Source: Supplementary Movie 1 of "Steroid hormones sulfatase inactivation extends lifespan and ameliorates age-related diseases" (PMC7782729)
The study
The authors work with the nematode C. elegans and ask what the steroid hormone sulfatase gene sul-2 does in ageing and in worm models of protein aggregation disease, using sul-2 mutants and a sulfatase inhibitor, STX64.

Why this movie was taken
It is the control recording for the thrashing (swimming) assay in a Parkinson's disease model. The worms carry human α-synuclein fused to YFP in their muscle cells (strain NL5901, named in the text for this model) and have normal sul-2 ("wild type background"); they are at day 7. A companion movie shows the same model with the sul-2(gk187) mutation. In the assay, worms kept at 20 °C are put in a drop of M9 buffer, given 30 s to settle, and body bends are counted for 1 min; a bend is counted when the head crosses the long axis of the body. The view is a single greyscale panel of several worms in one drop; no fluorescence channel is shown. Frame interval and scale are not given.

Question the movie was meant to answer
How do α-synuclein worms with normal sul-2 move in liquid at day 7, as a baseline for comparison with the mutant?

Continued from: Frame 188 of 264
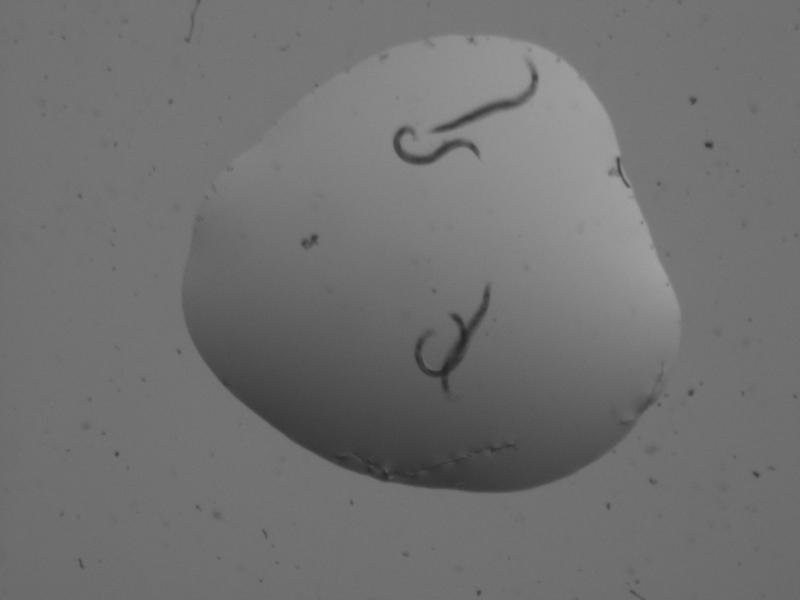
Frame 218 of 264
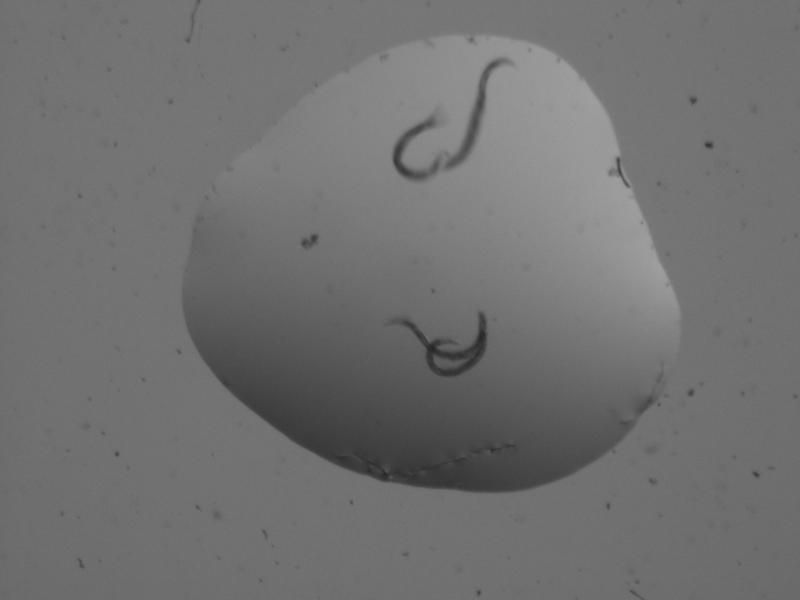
The upper-right worm appears to abort a stroke. It releases a shallow U near frame 198, about 12 frames after hooking, but its outer end only straightens before curling back to the same side by about frame 205. It then deepens into a U, and by frame 218 its outer end has begun to hook to the opposite side. Its inner end touches the upper-left worm through much of this, so contact could have cut the stroke short, as could unsteady motor drive; its cycle is not fixed.

The upper-left worm fails to propagate its third wave. Its lower end swings back to the original side by frame 203, and the body tightens into a near-closed coil by frame 213. The upper end then leads the unfurling within about five frames, so the muscle can still release quickly. In crawling worms, long reversals often end in a similarly deep omega bend as forward movement resumes (PMC3614513); this coil could be its counterpart, or contact or a cramp-like pause.

In the lower pair, one worm bows briefly to the opposite side near frame 193 and rejoins its neighbour by frame 203. They share a deepening bend until about frame 213, when a free end sweeps outward, so their alignment is again temporary.

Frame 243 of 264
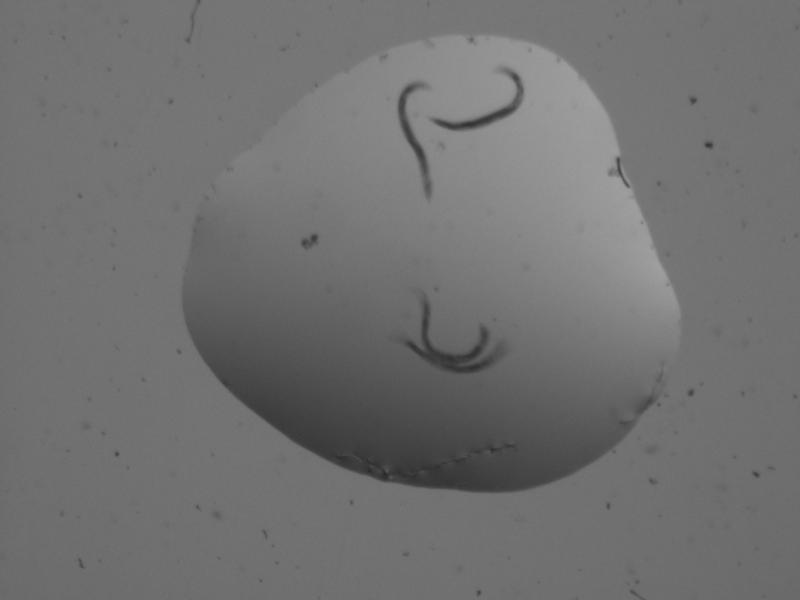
The upper-left worm drives its bending from the upper end again: that end opens, curls back to the same side, then crosses over by frame 235 while the old bend moves toward the lower end and fades. Waves thus run as they did before frame 150, so the upper end is probably the head and the lower-end waves were probably a spell of backward swimming. The opposite bend stays shallow and confined to the front, and the upper end swings back by frame 243, so drive probably switches before the bend spreads along the body.

The upper-right worm holds its cane-like arch until about frame 231, then its outer end leads a quick return to the original-side hook, 31–35 frames after frame 208. Its slower rhythm has resumed.

In the lower pair, one worm flips into an opposite arch by frame 231 and rejoins its neighbour by frame 239. The neighbour keeps a nearly closed C before one end opens, again showing persistent one-sided bending beside brisk reversals.

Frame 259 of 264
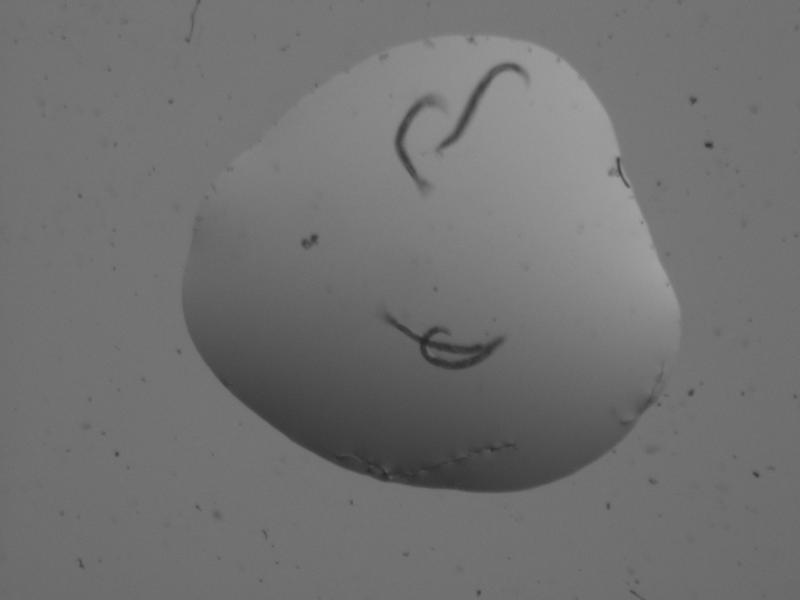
The upper-left worm now thrashes fully and fast, so its motor circuit and muscle can still carry alternating bends along the whole body. Its front bend passes to mid-body and then the lower end by frame 248. The upper end leads the opposite C, complete by frame 254, and a front hook like that of frame 246 returns by frame 259, about 13 frames later. This strengthens the case that the upper end is the head. It also shows that the shallow, confined bend near frame 235 was not this worm's limit: its slowness varied with neural state or effort, rather than reflecting fixed muscle weakness alone.

The upper-right worm keeps its U until about frame 251, then its outer end leads a quick crossing to the cane-like arch by frame 259; frame 256 superimposes two postures, blurring exact timing.

In the lower pair, one free end curls oppositely and then straightens, apparently without a whole-body reversal, while the other worm tightens one end into a hook. Fast and partial strokes thus coexist in this baseline.

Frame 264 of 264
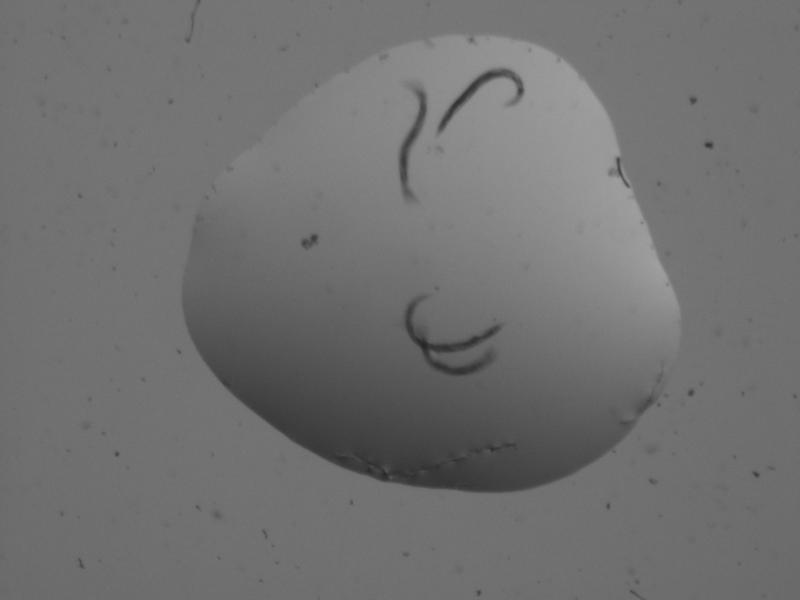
The upper-left worm is still in its brisk swimming state as the recording ends, with its motor circuit sending alternate bends down the body in quick succession. Its front hook spreads into a full C by frame 261; the upper end then opens and crosses to the opposite side by frame 264, while the lower half keeps the old curve. This again favours the upper end as the head. Frame 263 superimposes two postures, so the crossing is timed only to within a frame or so.

The upper-right worm builds and holds its arch, the outer end curling tighter while the rear stays straight. In the lower pair, one free end swings from extended to curled and the other worm's hook appears to open, though overlap obscures the details.

At day 7, then, these worms keep dorsal-ventral alternation but use it unevenly, with fast reversals, holds and partial strokes. Variable motor drive probably contributes; α-synuclein's share needs a comparison without the transgene.

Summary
Each worm swims by alternating contraction of dorsal and ventral body-wall muscle, driven by cholinergic and GABAergic motor neurons, and passing the bend along its body. All four adults thrashed at some point, but unevenly and with little net travel. The upper-right worm's probable head led every clear stroke, with a slowly built U and a fast release. Its releases came about 18–24 frames apart until frame 106, then about 30–40, with an aborted stroke near frame 200. The upper-left worm began with strokes about 21 frames apart, then slowed after about frame 41, with its rear bent one way until about frame 155 and head swings aborted near frames 105 and 130. It sent waves from its opposite end around frames 153–188, probably swimming backward, coiled by frame 213, then swam briskly with about a 13-frame cycle from frame 246. In the lower pair, one worm repeatedly flipped and returned, often within about 16–20 frames, while its neighbour stayed bent mainly one way; overlap obscured them at times. Muscle and circuit thus retain fast alternation at day 7, but its use is irregular, probably partly through variable motor drive.

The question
The movie answers partly. At day 7, α-synuclein worms with normal sul-2 remain mobile in liquid, thrashing intermittently with a wide range of vigour. Full, fast reversals appear at frames 34–47 and 246–264; a sustained one-sided posture at frames 41–68; partial or aborted strokes at frames 101–136, 199–205 and 235. Cycles of roughly 13–40 frames cannot become bends per minute without a frame interval. Only four animals are shown, two overlapping, so this baseline is qualitative. In the companion sul-2(gk187) recording, one well-separated worm reverses its mid-body bend roughly every 16 frames late on, against about 26 for the upper-right worm here. That agrees with better swimming in the mutant, but it compares single animals at unstated frame rates. The movie cannot show whether α-synuclein causes the unevenness; that needs age-matched worms without the transgene. In wild-type worms, age alone lowers stroke rate and raises bending asymmetry and curling (PMC4102393).

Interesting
First, the upper-left worm thrashed regularly, slowed to partial strokes, then returned to fast whole-body thrashing (frames 1–41, 41–150 and 246–264). Its slowness therefore probably reflects a changing neural state more than fixed muscle weakness; I am confident of the change, less of its cause. Longer recordings with muscle calcium imaging, or optogenetic drive of cholinergic motor neurons, could separate the two.

Second, the same worm's bending waves ran from the opposite end around frames 153–188, having run from the upper end before and doing so again afterwards. A spell of backward swimming is the likeliest reading, and these waves reversed the rear that its slow forward strokes had failed to reverse. Confidence is moderate because the head is not resolved. A head marker with AVA or A-type motor neuron calcium imaging would test it.

Third, the upper-right worm swam mainly with its front half, which turned through about 3 radians in its deep U while the rear half turned through about 1. Its arches often matched the U in front but left the rear nearly straight (frames 143, 225, 262). Biased or weak posterior motor drive or uneven muscle damage could explain this; I am fairly sure of the pattern. One mutant worm in the companion recording also bent mostly at one end, so the pattern may not be specific to normal sul-2. Curvature tracking with α-synuclein–YFP imaging of dorsal and ventral muscle along the body would test whether inclusions match the weaker regions.

